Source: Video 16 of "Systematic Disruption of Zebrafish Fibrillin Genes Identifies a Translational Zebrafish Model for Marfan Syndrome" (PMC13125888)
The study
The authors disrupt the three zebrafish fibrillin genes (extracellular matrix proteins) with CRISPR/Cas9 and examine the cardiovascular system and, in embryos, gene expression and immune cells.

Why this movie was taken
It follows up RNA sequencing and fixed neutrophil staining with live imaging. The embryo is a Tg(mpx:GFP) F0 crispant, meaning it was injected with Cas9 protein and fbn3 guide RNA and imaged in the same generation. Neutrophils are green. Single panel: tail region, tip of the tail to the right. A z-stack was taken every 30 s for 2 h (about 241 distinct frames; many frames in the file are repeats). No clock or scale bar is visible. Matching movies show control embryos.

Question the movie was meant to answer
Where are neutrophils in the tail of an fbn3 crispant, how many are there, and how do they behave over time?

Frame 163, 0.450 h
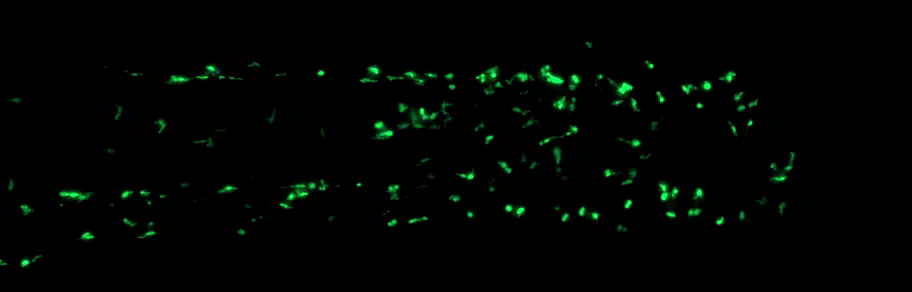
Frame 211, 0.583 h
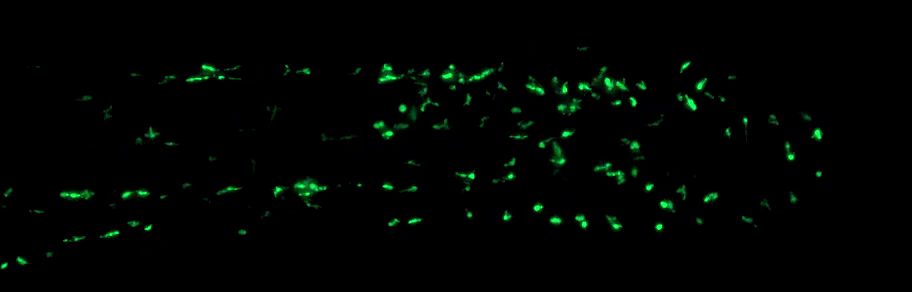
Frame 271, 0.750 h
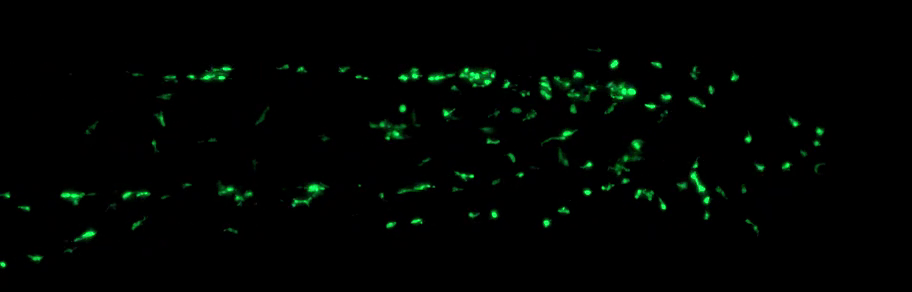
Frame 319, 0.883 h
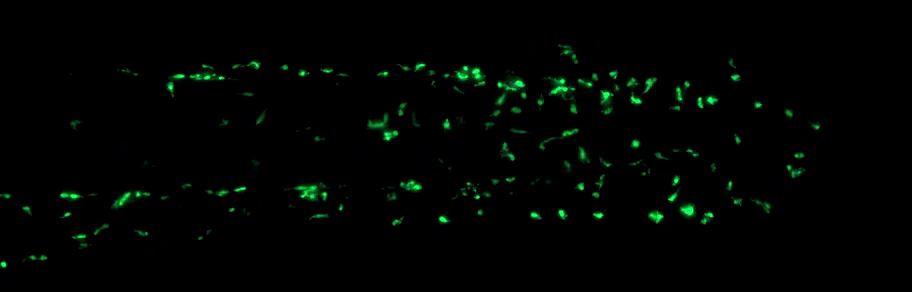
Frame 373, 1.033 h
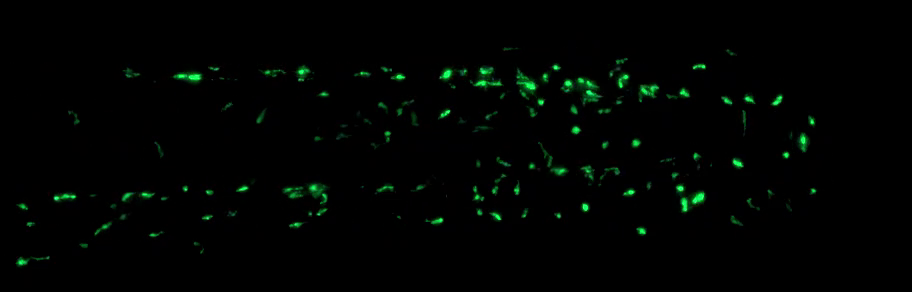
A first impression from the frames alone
Neutrophils repeatedly form hollow rings around unlabelled centres. Seen: several gatherings are hollow rings, arcs or rosettes and not solid clumps, including a small ring already at 0.342 h that the notes do not mention. They occur at different sites and last minutes. Known from other work: neutrophils can swarm around a single dying cell, and macrophages can screen small damage. Inference: the cells may surround discrete unlabelled objects such as a dying cell, a macrophage or a damaged skin or matrix spot. Weak tissue lacking fibrillin-3 could suffer many microscopic injuries, which would give many small, brief targets in place of one wound. Chance overlap in projection could also draw rings.

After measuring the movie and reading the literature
Neutrophil rings are no commoner than chance
White blood cells in this zebrafish tail do line up briefly as small rings, but scrambling the same moving cells in time gives about as many rings or more, so the rings are not evidence that the cells surround hidden objects.

The deciding tests cannot be run on this file: there are no separate z-planes, no transmitted light and no marker of dying cells, macrophages or matrix. What can be asked is whether neutrophils in this fibrillin-3 crispant tail form rings more often than moving, crowded cells would by chance.

The shapes can be seen. I followed six sites. A dorsal arc appears at 20 min, a loop ventrally at 75.5-77.5 min, another at 91-93 min, and four cells close in on one point from 116 to 120 min. They are less hollow than described: the dorsal gathering at 41 min has a bright centre, the loops look like a few bent cells, and the last gap is filling with green as the movie ends. Clear outlines last about one to three minutes.

A ring detector that finds 98-100% of planted rings also flags 6 of 6 sites within two frames. I compared the movie with versions rebuilt from the same cells but with tracks shifted in time or space, or cells drawn independently. At the strict cut the movie had fewer rings than 30 of 30 full-field scrambles: about 3.3 per frame against 3.4-5.5. In the distal tail it had fewer than 6 of 6 time shifts. Rings lasting about two minutes were fewer too.

Some measurements point the other way. In the distal tail the movie exceeded 4 of 6 space shifts. At looser cuts it exceeded all 8 space shifts, although it stayed below or within the time shifts. Rings of about four minutes were level: 9 against 8, 8 and 8. Dense patches, not rings, exceeded both kinds of shift, about 1.5-fold for time shifts. So cells are not wholly independent: brief clusters, shared routes or waves of cells could explain this, and I could not separate them; my convergence count is biased.

Rings also occur in the other three movies, two of them control-like, with no excess over time shift at the strict cut in 0 of 3. With one embryo each, no genotype comparison is made.

The source paper describes more, dispersed, patrolling neutrophils; I found nothing on rings or clusters in the passages read or in Figure 6. The nearest opened work shows transient clusters at cut fins centred on a neutrophil (PMC8298094). Chance arrangement is the best reading, about 80%. That neutrophils encircle hidden micro-injuries is not supported; single events remain untested.

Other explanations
1. Brief neutrophil clustering, some clusters passing through a ring outline (about 14% as the cause of some named shapes). For: dense patches above both nulls; four cells close in at 116-120 min, one event cut off by the movie end; transient clusters known at zebrafish wounds. Against: no ring excess over time shifts at the strict cut; shared routes or waves of cells would also make dense patches; my convergence count did not support it (46 vs 47-207) but is biased.
2. Neutrophils ringing an unlabelled target such as a dying cell, macrophage or damaged matrix (about 5%). For: dark gaps at 75.5-77.5 and 91-93 min; distal dark-centred rings exceed 4 of 6 space shifts. Against: dark-centred rings below 6 of 6 time shifts; no marker; final centre fills with green.
3. File or display artefact as the sole cause (about 1%). Repeated frames were removed and 0.17% of pixels are at or above 250.

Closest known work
Nearest: PMC8298094 (opened): mpx:GFP zebrafish larvae after tail-fin cutting; transient clusters that form and dissolve (<1 h) in 14% of larvae, persistent swarms in 50%, centred on a pioneer neutrophil. Same: reporter, tail, brief clusters. Differs: deliberate wound; centre is a labelled neutrophil, not an unlabelled object.
PMC7372224 (opened): laser-wound swarming in zebrafish larvae; neutrophils cluster at a wound core and dying ones typically eject themselves from the cluster. Differs: known wound, calcium and death reporters.
PMC8648768 (not opened; search result): its opening lists a 2019 Cell paper on macrophages cloaking microlesions; a lead only.
Searches on fibrillin with neutrophils and on spontaneous clusters returned no ring report. What is left as new: nothing established, because rings show no excess over time-shifted cells at the strict cut.

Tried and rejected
First crops used overview coordinates that do not map simply onto full frames and missed most of the events; events were relocated. Two null scripts printed no results, presumably out of time, and were replaced. Not supported: excess of strict rings, of large distal or dark-centred rings over time shift, of about 2-min rings. Mixed: distal rings and looser cuts against space shift, about 4-min rings. Unusable: convergence count. An earlier single-frame score of 0.69-0.94 for the named sites raised the worry that the strict cut missed them; a check shows 6 of 6 reach it within 2 frames. Limits: tracks are short (median 6 frames); watershed splits clumps, but observed and scrambled movies were rebuilt from the same pieces; no z data; one embryo per movie; 2-3 runs per null in checks in a check.

